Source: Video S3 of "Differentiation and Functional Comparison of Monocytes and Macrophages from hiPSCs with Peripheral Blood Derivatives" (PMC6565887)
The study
The authors make monocytes from human induced pluripotent stem cells (hiPSCs), turn them into macrophages, and compare both with cells from human blood in functional tests, including how macrophages handle bacteria, apoptotic cells and tumour cells.

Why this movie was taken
It belongs to the tumour cell assay. Unpolarized (M0) macrophages from hiPSC line LU83 are co-cultured with Jurkat cells, a human T cell lymphoma line with high surface CD47. CD47 binds the macrophage receptor CD172a and is known as a "don't eat me" signal; for the matching still image, the Jurkat cells were pre-treated with a CD47-blocking antibody and labelled with green CFSE. The frames shown are greyscale transmitted light (the still is called phase contrast), with no green visible and no label saying which cell is which. Single panel. Filming is stated as 30 min after co-culture began; 30 s between frames, so 88 frames would span about 44 min. No printed clock. Scale bar 50 µm.

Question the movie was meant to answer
How do macrophages and tumour cells behave towards each other when in contact, and does their arrangement or shape change over time?

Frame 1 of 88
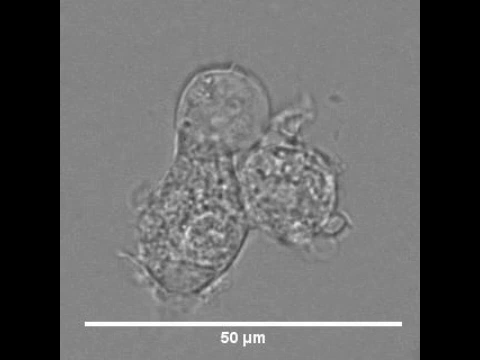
Macrophages decide whether to eat a neighbour by weighing signals at the contact. Antibody-coated targets engage Fc receptors, which drive actin to push a membrane cup around the prey, while CD47 on the target binds CD172a (SIRPα) and, as known from other work, recruits phosphatases that restrain this machinery. Jurkat cells carry plenty of CD47; a blocking antibody should lift the brake and, depending on its isotype, may also opsonize the cell. Whether the cells filmed here were treated is not stated. The movie asks what follows contact: holding, engulfment or release.

About 30 min into co-culture, three cells are already joined. The smooth, round cell, about 14 µm across with few granules, is probably the Jurkat cell. The two coarsely granular cells are probably macrophages, since their cytoplasm is packed with vesicles and their edges bear folds and ruffles, signs of active cortical actin. The larger one is elongated and meets the smooth cell across a broad base, their outlines nearly continuous on one side; the rounder one presses against both. Such a wide junction fits firm adhesion or an early phagocytic cup, but a single focal plane cannot separate these from simple overlap. No engulfment is established yet, as most of the smooth cell still lies outside.

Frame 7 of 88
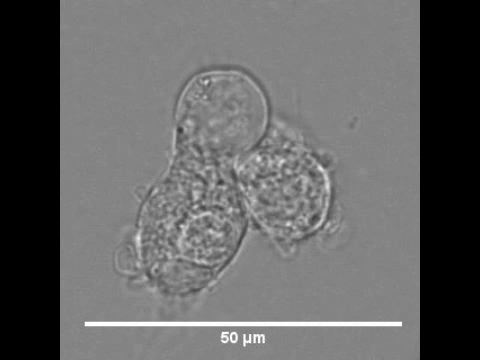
Both granular cells keep remodelling their surfaces while the three-cell contact holds, so over these 3 min the cells probe each other without visible engulfment. The rounder macrophage had raised a tall fold beside the smooth cell. Within about 90 s the fold shrinks back, leaving a low, faint veil in the angle between them. At the free end of the elongated macrophage, a thin projection lengthens and then opens into a curved loop.

Such turnover within tens of seconds fits ruffles built by Rac-driven, Arp2/3-branched actin, which fold back or are withdrawn as the filaments disassemble. Because ruffles also arise away from the smooth cell, they probably reflect general surface sampling or macropinocytosis, and need not be a response to prey.

The smooth cell keeps its size and dome shape, and no rim of macrophage advances over it. Its tip does move about 0.5 µm toward the elongated macrophage's body and the notch beside their neck becomes slightly shallower. That is near the limit of what can be resolved, so it is only a hint that the junction is settling and not static. A single plane could also miss membrane spreading above or below.

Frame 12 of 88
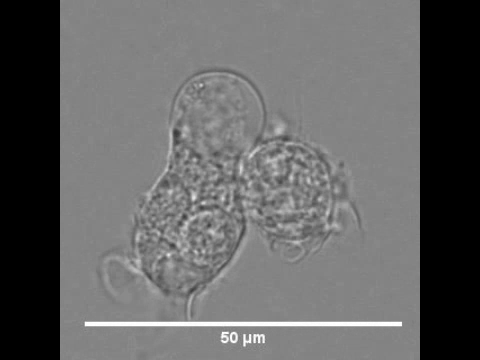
Both macrophages now put most of their visible surface activity at their free edges, away from the smooth, probable Jurkat cell. Over these 2.5 min the elongated macrophage's loop collapses to a small tuft within about a minute, then a new one extends about 6 µm. From about 2 min in, a separate thin process grows at its tip, reaching roughly 5 µm. The rounder macrophage sends out several curved folds and spikes on its outer side, while the veil facing the smooth cell shrinks to a small, blurred remnant.

Rapid collapse and regrowth at one site suggests a locally recurring zone of actin assembly, probably Rac-driven ruffling; the narrow processes could be filopodia or sheets seen edge-on. This strengthens the reading of general sampling or macropinocytosis over a prey-directed cup.

The smooth cell keeps its dome, with no rim climbing over it, yet it moves another 0.5 µm or so into the elongated macrophage, about 1 µm since the start. Slow sinking or tightening adhesion would both fit, and neither needs the visible ruffles. Whether CD47–SIRPα restraint is acting cannot be read here.

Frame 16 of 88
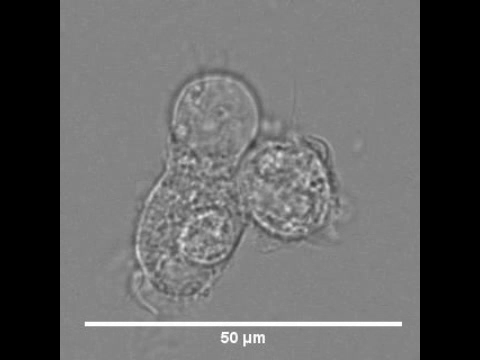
Both macrophages keep recycling their surface protrusions while holding the smooth, probable Jurkat cell, so over these 2 min contact persists without engulfment. The elongated macrophage loses the thin process at its tip within a minute and shrinks its loop, which gives way to a curved strand about 5 µm long. The rounder macrophage raises a spike on its lower side within a minute, replaces it with curved folds, and later shows a layered fold on its outer edge. These lifetimes fit continued actin assembly and disassembly, probably with some membrane folding back.

In the last 30 s the smooth cell looks about 0.5 µm narrower and its junction more pinched, but all three cells change contrast together, so a focus shift is likelier than constriction. The smooth cell also ends about 0.5 µm nearer the elongated macrophage's body, much of it at that same focus shift, so this interval alone does not show it sinking.

The sharper plane also clearly outlines a round body about 8 µm across, present throughout inside the elongated macrophage: perhaps its nucleus, or a large vacuole or earlier meal. Its mere presence cannot be counted as uptake of this Jurkat cell.

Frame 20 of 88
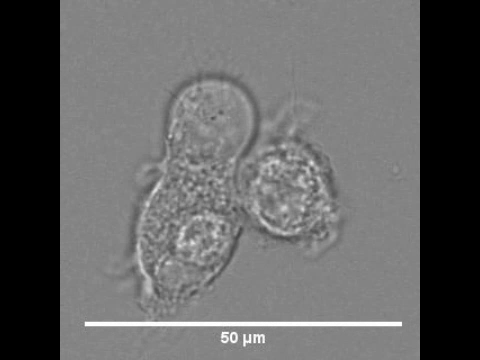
Both macrophages now ruffle close to the smooth, probable Jurkat cell as well as at their free edges, so surface activity is less polarized away from it than in the preceding minutes. About a minute in, the elongated macrophage raises a small bump at the neck just below the junction, which opens into a loop about 4 µm across. In the last 30 s, the rounder macrophage raises a blurred veil about 5 µm tall, probably out of the focal plane, beside the smooth cell, while its upper outer fold flattens and a lower one broadens. The elongated cell's tip extends a spike of about 6 µm, then pulls back to a tuft.

These shifts fit actin assembly moving between cortical sites, perhaps including contact-triggered signalling. Yet the new folds flare outward and do not wrap the smooth cell, so they are not evidence of a closing cup.

The smooth cell stays about 14 µm wide but moves roughly 0.6 µm further into the elongated macrophage, with focus steady. That makes about 2 µm since the start, too steady to be focus alone. The cell is being drawn in or is settling into a tightening contact, without a visible rim around it.

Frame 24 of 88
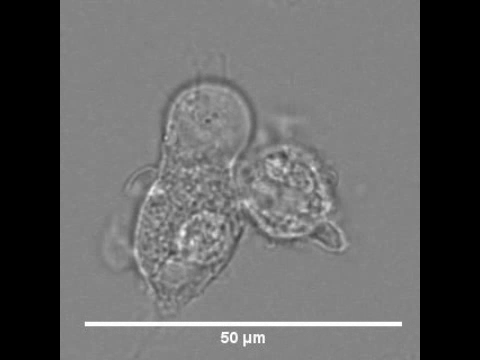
Both macrophages are turning broad ruffles into discrete, looped folds while the smooth, probable Jurkat cell keeps sinking slowly toward the elongated one, by another 0.5 µm. Over these 2 min the rounder macrophage's ragged lower outer fold draws together into a sharply edged loop about 6 µm long, pointing away from the smooth cell. Its veil beside that cell first broadens, curls into a loop by 90 s, then collapses to a faint bar within 30 s. The elongated macrophage raises a similar loop on its lower flank, while its neck fold flattens and reopens as an arc.

Curling edges fit actin-driven ruffles folding back, which could close into macropinosomes, but no vesicle is seen pinching inward.

The smooth cell bears fine hairs on its free dome, now up to about 5 µm, probably filopodia, microvilli or retraction fibres, although focus affects their visibility. It remains about 14 µm wide, with no rim advancing over it. An unchanged cell moving as a whole, nearly 3 µm since the start, fits being drawn into the macrophage surface better than being deformed by a cup.

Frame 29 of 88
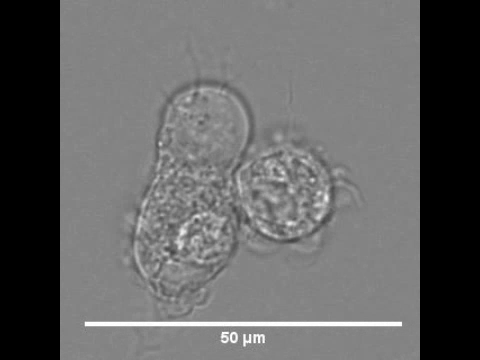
The rounder macrophage gathers itself into a more compact, rounded body over these 2.5 min, while the elongated macrophage keeps drawing in the smooth, probable Jurkat cell by a few tenths of a micrometre. The rounder cell's sharp lower outer loop shortens, crumples within about a minute and is nearly gone by the end. Meanwhile the upper outer side raises a spike that becomes curved strands about 5 µm long. This turnover probably reflects actin disassembling at one site and assembling at another. The rounder cell's border toward its neighbours also becomes distinct, weakly arguing against fusion or uptake there, since a focus change may contribute.

The elongated macrophage loses its neck arc within about a minute and its flank loop shrinks to tufts. Its tapered tip blunts and spreads into small ruffles, consistent with cortical reshaping rather than migration toward prey.

Hairs on the smooth cell's dome now reach about 7 µm, favouring filopodia or retraction fibres over ordinary microvilli. Retraction fibres would fit a dome that is withdrawing from them. No cup rim climbs over it.

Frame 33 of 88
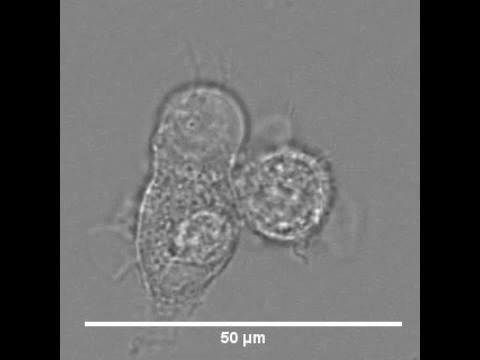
The rounder macrophage reverses its brief compaction and extends cytoplasm into the angle between its two neighbours, so the three-cell contact is still being remodelled over these 2 min. Its sharp inner border fades within 30 s, and a granular lobe about 3 µm wide fills the gap by the end. This could be a pseudopod or contact spreading, with a focus change contributing. The elongated macrophage's edge remains traceable, so fusion is unsupported.

Above the lobe, the rounder macrophage raises a curved veil about 6 µm wide beside the smooth, probable Jurkat cell. Its outer spikes come and go within 30–60 s as a broad, faint sheet appears. The elongated macrophage loses its tip ruffles but pushes a new fold and spikes about 7 µm from its far flank, probably through relocated actin assembly.

The smooth cell's dome persists, and neither lobe nor veil visibly wraps it. Its drift into the elongated macrophage is small here, about 0.2 µm, but the notch beside their neck is now less than half its starting depth. The contact has therefore broadened over the movie so far, although closure around the prey is not seen.

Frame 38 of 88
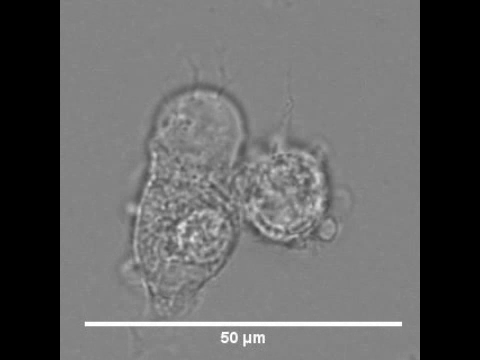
The smooth, probable Jurkat cell moves a further 0.7 µm or so into the elongated macrophage over these 2.5 min, one of its larger steps, while the rounder macrophage shifts from broad sheets to compact and pointed protrusions. The rounder cell's faint outer sheet narrows within 30 s and blurs. About 90 s in, a smooth, sharply rimmed sphere some 4 µm across stands at its lower outer edge, then shrinks to about 3 µm. The abrupt appearance and slower shrinkage fit a bleb, where pressure lifts membrane off the cortex before actin and myosin pull it back; a rounded ruffle is the alternative. Beside the smooth cell, its veil fades and a tapering spike about 8 µm long becomes clear where a faint filament already stood.

The elongated macrophage withdraws its flank fold and spikes to small knobs within about a minute. Its edge facing the rounder macrophage, which I called traceable, is now lost among oblique striations, perhaps overlapping or interleaved membranes; fusion remains unproven.

The smooth cell keeps its roughly 14 µm dome, so it is moving inward as a whole, about 4 µm since the start. Contractile or adhesive pulling at its base would fit, yet no rim encloses it.

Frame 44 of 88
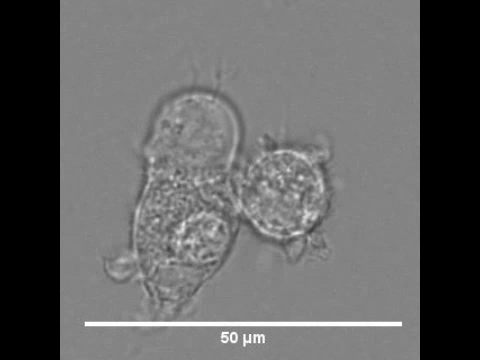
The rounder macrophage swaps its bleb-like sphere and long spike for short looped folds over these 3 min, while all three cells stay joined. The sphere shrinks steadily and is gone about 2 min in, which supports a bleb being pulled back, though its roughly 3 min life is long for one. Nearby, a thin process reaches about 6–7 µm within a minute, opens into a loop by 2 min, then breaks down into two flaps. Beside the smooth, probable Jurkat cell, the spike withdraws or leaves focus; a separate loop rises, then crumples in the last 30 s.

The elongated macrophage throws out a cup-shaped fold about 5 µm across from its far flank within the last 30 s, consistent with a fresh Rac-driven ruffle facing medium, not prey.

The border between the macrophages is readable again, so its earlier loss probably reflected overlap or focus, and fusion is less likely. The smooth cell keeps its dome with no rim advancing, and its inward movement slows to a few tenths of a micrometre. A slow, uneven pull fits better than a cup that zips steadily around its prey.

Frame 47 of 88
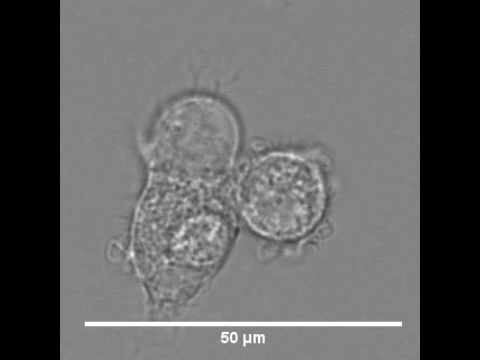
A new membrane fold rises at the outer edge of the junction between the elongated macrophage and the smooth, probable Jurkat cell, making it the best candidate so far for contact-directed activity. It appears within 30 s and persists, reaching about 5 µm along the lower dome by 90 s. A macrophage ruffle or the start of a cup would both fit, though either cell could own it. A gap separates it from the dome and it leans outward, whereas a zippering cup should hug its prey, so engulfment is still not shown.

Elsewhere, actin-based folds probably keep turning over. The elongated macrophage's flank cup breaks into strands within a minute, then is replaced by a loop about 3 µm across; the rounder macrophage's lower flaps crumple, leaving a faint loop. A vesicle-like profile sharpens above the elongated cell's inner body, but focus could explain this, so it cannot be called fresh uptake.

The smooth cell moves together with the elongated macrophage, gaining no more than about 0.1 µm on it. The fold therefore arises while sinking is nearly paused, after about 4 µm in all, at a junction much broader than the neck at the start.

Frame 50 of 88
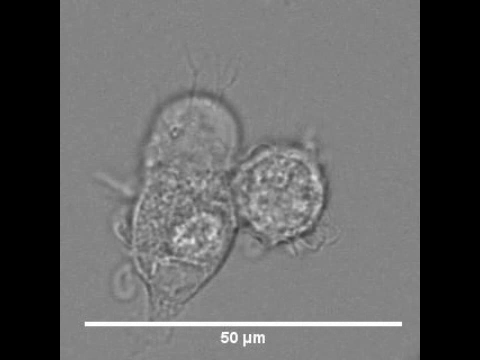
The fold at the edge of the junction with the smooth, probable Jurkat cell withdraws over these 90 s, shrinking to a small knob by about 1 min and then vanishing as focus shifts. That weakens my last note's best candidate for contact-directed activity: a transient ruffle fits better, since a productive cup should keep advancing along its prey.

Actin assembly probably moves to nearby cortex. In the last 30 s a tapering process about 7 µm long projects from the elongated macrophage's flank, just below the junction but pointing away from the dome, while two curled folds replace the single flank loop. The rounder macrophage loses its smooth outline for a wavy, layered margin on the side nearest the smooth cell and frilled strands on its lower outer edge.

The smooth cell keeps its dome. Its hairs look sharper and its rim dimmer, as expected from a focus shift, which may also hide the notch at its base. It ends about 0.3 µm nearer the macrophage's body, but part of that coincides with the focus change, so this interval alone does not show further sinking. No engulfment is visible.

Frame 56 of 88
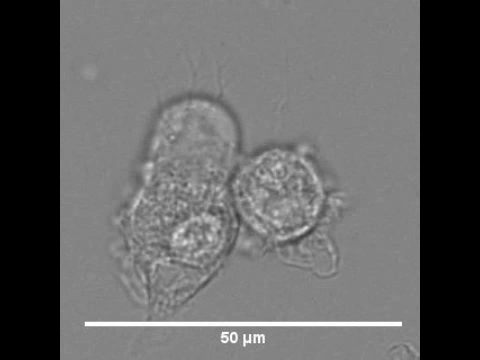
The rounder macrophage throws out its largest thin sheet in recent minutes, away from the smooth, probable Jurkat cell, while all three cells stay joined. Its lower folds and spikes change every 30 s until, about 2 min in, a clear loop some 7 µm across appears within one frame. That is fast for new actin growth alone, so an existing ruffle probably unfolded or swung into focus. A bleb could inflate this quickly, but by the end the loop has become layered and lobed, which fits a folding sheet better. No closing macropinosome is visible.

The same cell's wavy margin near the smooth cell rounds up, and a fine filament roughly 10 µm long becomes discernible above it, perhaps a filopodium. The elongated macrophage withdraws its flank process within about a minute and spreads ruffles down that side.

The notch at the smooth cell's base is clear again, supporting focus as the reason it faded. The dome remains uncovered, but it sinks another 0.3–0.4 µm at steady focus, bringing the total to about 5 µm. The pair is thus shortening even though the visible ruffling happens elsewhere.

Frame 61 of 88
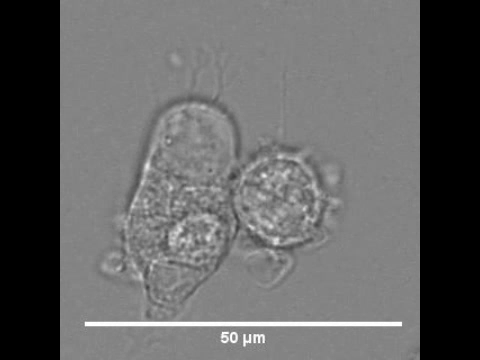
The contact between the elongated macrophage and the smooth, probable Jurkat cell visibly changes shape over these 2.5 min, as the slow sinking of the smooth cell removes what remains of their neck. The notch at the smooth cell's outer base fills in, mostly in the last minute, leaving a nearly straight flank shared by both cells, while a curved boundary sharpens between smooth and granular cytoplasm. The smooth cell moves about 0.4 µm further in during the same time, without a focus jump. Macrophage cytoplasm rising around the base, driven by actin, would fit an early cup; tighter adhesion would also fit. The dome stays uncovered, so engulfment is not established.

The rounder macrophage keeps ruffling. Its large outer loop breaks up within 30 s; a neighbouring loop shrinks to a knob about 3 µm across before a broader fold appears at the end. A small loop near the smooth cell closes into a ring, then crumples within a minute, favouring a transient ruffle over a sealed macropinosome. The elongated macrophage's flank ruffles likewise give way to a compact loop.

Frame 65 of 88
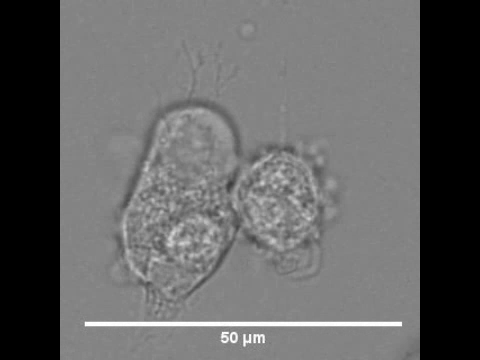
The elongated macrophage keeps its broadened hold on the smooth, probable Jurkat cell, which suggests the reshaping I noted was real and not a passing focus effect. Over these 2 min the shared outer flank stays straight up to the smooth cell's shoulder, and the notch does not return even though focus changes in the third 30 s. Granular cytoplasm ends up perhaps 1 µm nearer the dome's tip, and the smooth cell sinks about 0.3 µm, but the boundary blurs at the same focus change, so macrophage membrane sliding over the base is only a guess. The dome's free side remains uncovered, so engulfment is still unproven.

The rounder macrophage's lower loop breaks into small lobes within 30 s, and layered folds about 5 µm across rise beside it by the end, probably a renewed round of actin-driven ruffling. The elongated macrophage's flank loop withdraws within about a minute.

The smooth cell's hairs, about 10 µm long, now look branched. Their tips have stayed nearly in place while the dome receded, so they are more likely retraction fibres than growing filopodia.

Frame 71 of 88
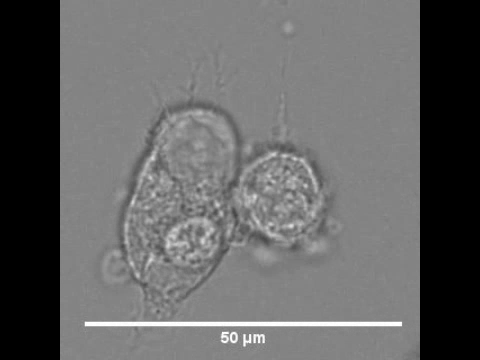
The elongated macrophage has probably extended its cytoplasm alongside the smooth, probable Jurkat cell, the strongest sign yet of an advancing cup. Over these 3 min, granular cytoplasm becomes clearer as a wedge along the shared outer flank, ending about 2 µm nearer the dome's tip, and by the end the smooth cell's base looks rounded within it. The smooth cell itself sinks only about 0.2 µm, so this is mainly macrophage cytoplasm moving up, or coming into view, and not prey moving down. About 2 min in, a curled fold some 6 µm long appears at that shoulder within one frame, then breaks down to small bumps within a minute. Ruffling so high on the flank fits macrophage membrane having reached there, though the smooth cell could own the fold. An arc also sharpens inside the dome; it could be a covering rim or simply the Jurkat nucleus in better focus. Hairs still project from the dome, so complete engulfment is not shown.

The rounder macrophage becomes more evenly round as its lower folds blur away. Its fine upper filament thickens at the base into a process about 7 µm long, while small folds fill the lower angle between the macrophages, probably through relocated actin assembly.

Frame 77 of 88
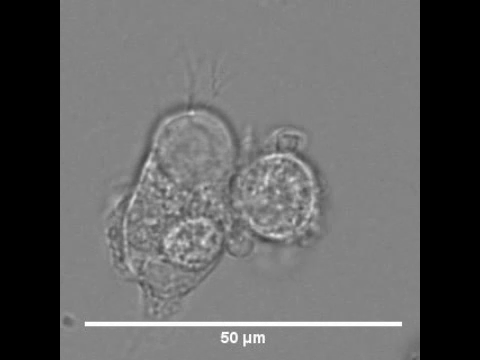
The elongated macrophage holds the smooth, probable Jurkat cell without visibly extending its cup over these 3 min. The last ruffles at the smooth cell's shoulder disappear, a slight angle returns there, and the granular wedge still ends about 7–8 µm below the dome's tip. The smooth cell sinks by no more than about 0.2 µm, so both ways of enclosing it have slowed together. The arc inside the dome persists, so it is probably a real structure, but a Jurkat nucleus and a covering membrane rim still look alike. A partial cup that has stalled, or firm adhesion, fits best.

Actin-driven ruffling continues elsewhere. The elongated macrophage's flank loop shrinks by 90 s, then a new one expands into a ruffled sheet about 15 µm long, facing medium. The rounder macrophage replaces its long upper process with a loop, two horns, one spike, then a cup-like fold about 5 µm wide; some of these may be one curved sheet cut at different levels. Between the macrophages, a rounded lobe about 4 µm across becomes clear in the last 30 s, a bleb or rounded ruffle.

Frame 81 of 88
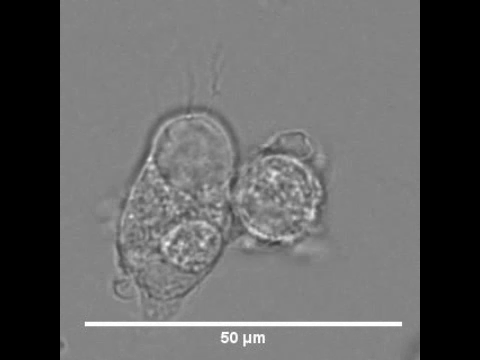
The elongated macrophage now seats the smooth, probable Jurkat cell in a rounded socket, yet its cup makes no measurable advance in these 2 min. Granular cytoplasm still ends at the smooth cell's shoulder, while the curved base and the double contour under the dome stay readable. That contour could be a thin macrophage layer over prey or the Jurkat cell's own cytoplasm around its nucleus. The hairs cannot decide this, since their owner is unproven.

Surface turnover stays fast. The elongated macrophage withdraws its broad flank sheet within 30 s, extends a finger-like process that opens into a blurred loop, then loses it, and a loop about 3 µm across forms near its tip. The rounder macrophage's upper fold narrows to a finger, widens into an angular sheet and leans over its own surface, as a folding actin ruffle would; no macropinosome is seen sealing. The lobe between the macrophages breaks into folds, reappears lobed, then flattens, favouring a ruffle over a bleb.

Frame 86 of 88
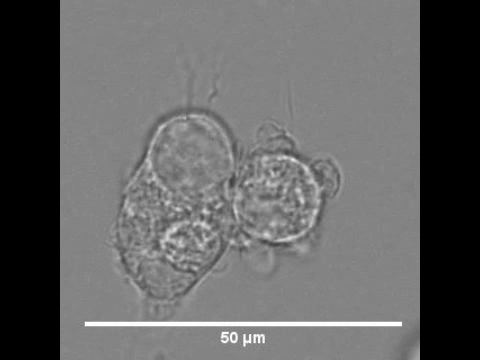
The rounder macrophage rebuilds its ruffles at two sites over these 2.5 min, while the smooth, probable Jurkat cell stays seated in the elongated macrophage without visible further uptake. The angular upper sheet collapses within a minute. A tent-like veil then rises beside the smooth cell, curls into a thin, flat-topped edge within 30 s, and ends as two overlapping loops. On its outer side, a small hook grows over about a minute into an arc and then a loop about 6 µm tall. This sequence fits an actin-rich sheet growing and curling back, as in macropinocytosis, but no vesicle is seen sealing inward. The veil nearest the smooth cell folds away without wrapping it.

The elongated macrophage withdraws its tip loop within about a minute, leaving small bumps on its flank. Its granular cytoplasm still ends at the smooth cell's shoulder, where a slight angle persists, and the smooth cell sinks by about 0.1 µm at most. A partial cup that has stalled, or firm adhesion, therefore remains likelier than rapid phagocytosis. Whether CD47 signalling holds it there cannot be read from shape alone.

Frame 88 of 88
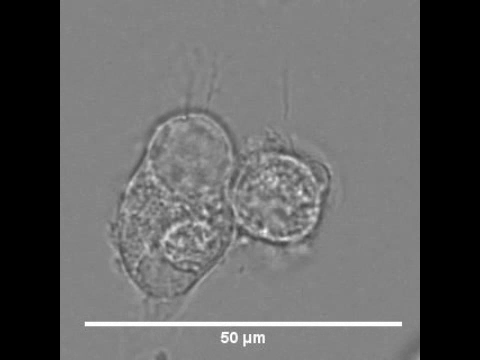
The movie ends with the smooth, probable Jurkat cell seated in the elongated macrophage but not fully engulfed. In this last minute the granular cytoplasm still stops at its shoulder, its dome and hairs remain exposed, and it sinks no further. Over roughly 44 min the smooth cell moved about 6 µm toward the macrophage's inner body without changing width, and slowed markedly in the last quarter. This fits partial uptake that slowed or stalled, or adhesive spreading around a cell that is never taken in. CD47–SIRPα restraint could contribute, but the treatment is unstated, and slow uptake may simply outlast the recording.

The two macrophages now meet along clearer, separate outlines. The granular folds in their lower angle mostly clear, and the elongated cell's flank bulges 1–2 µm toward its neighbour. Relaxing cortex or spreading contact could explain this, with focus contributing; the distinct borders argue against fusion.

The rounder macrophage's upper loops crumple into a ragged tuft within 30 s. Its outer loop fades, and a low arc about 4 µm long then lies against the cell. Rapid actin turnover probably continues, but no macropinosome is seen sealing.

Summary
A macrophage takes in a target by assembling actin around the contact and drawing the prey inward, while CD47–SIRPα signalling can restrain this by recruiting SHP-1/2 and limiting myosin IIA at the contact (PMC5225552). Here the granular, elongated macrophage held the smooth, probable Jurkat cell throughout and slowly drew it in, or spread around it. The smooth cell kept its 14–15 µm width but moved about 6 µm toward the round body inside the macrophage, which itself shifted little along that line. The movement was fastest early (about 2.7 µm in the first 11.5 min, roughly 0.24 µm/min) and nearly stopped late (about 0.6 µm in the last 11.5 min). From 0 to 43.5 min the pair shortened from about 36 to 29 µm, and the neck between them, about 9 µm wide at first, was lost. Between about 30 and 35 min, granular cytoplasm also rose along one flank, ending 7–8 µm below the dome's tip instead of about 11 µm, then stopped. This fits partial engulfment or contact spreading better than static adhesion. Both macrophages meanwhile raised and withdrew folds within about 0.5–3 min, probably actin ruffles. The rounder macrophage stayed attached without visibly enclosing its neighbour.

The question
The movie answers partly. Contact is sustained, and the arrangement clearly changes: frames 1, 24, 47, 65 and 88 show the smooth cell sinking as the neck disappears, frames 56–71 show one flank straightening and granular cytoplasm rising along it, and frame 88 shows the rounded socket most clearly. Complete uptake is not shown, because no rim is seen closing and one plane cannot reveal a thin membrane over the dome or separate cupping from overlap. In other work, macrophages given anti-CD47-coated Jurkat cells nibbled them (trogocytosis) 3–4 times more often than they ate them whole within an hour (PMC12716991), so contact without closure would not be unusual, though no bite is visible here. Cell identities are inferred from granularity. Without a stated treatment or a comparison movie, the effect of CD47 cannot be judged.

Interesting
First, the smooth cell sinks without visible ruffles wrapping it, and its hairs lengthen to about 10 µm as its dome recedes while their tips stay roughly in place (frames 24, 65, 88). Sinking into the phagocyte surface, as opposed to a rising cup, is known from complement-receptor uptake of red cells (PMC8191298); whether that receptor acts here is a guess. The hairs are probably retraction fibres left as the cell is drawn inward. Confidence is moderate, as focus affects visibility. Membrane dyes of different colours in each cell type, imaged in 3D with and without a CR3-blocking antibody, would reveal the hairs' owner and test the route.

Second, much of the ruffling occurs away from the smooth cell, even as the contact widens (frames 24, 47, 65). Macrophages ruffle and perform macropinocytosis constitutively (PMC4823870), so this may run alongside prey handling. The location is fairly certain, the function is not. Fluorescent dextran with LifeAct, with and without a macropinocytosis inhibitor such as EIPA, would test it.

Third, the elongated macrophage keeps a granule-poor zone at its far end, beside a round, textured body about 8 µm across (frames 1, 47, 88). These could be organelle-excluding cortex and a nucleus, or a vacuole and an earlier meal. Confidence is low. DNA and lysosome dyes, with prelabelled Jurkat cells, would distinguish them.

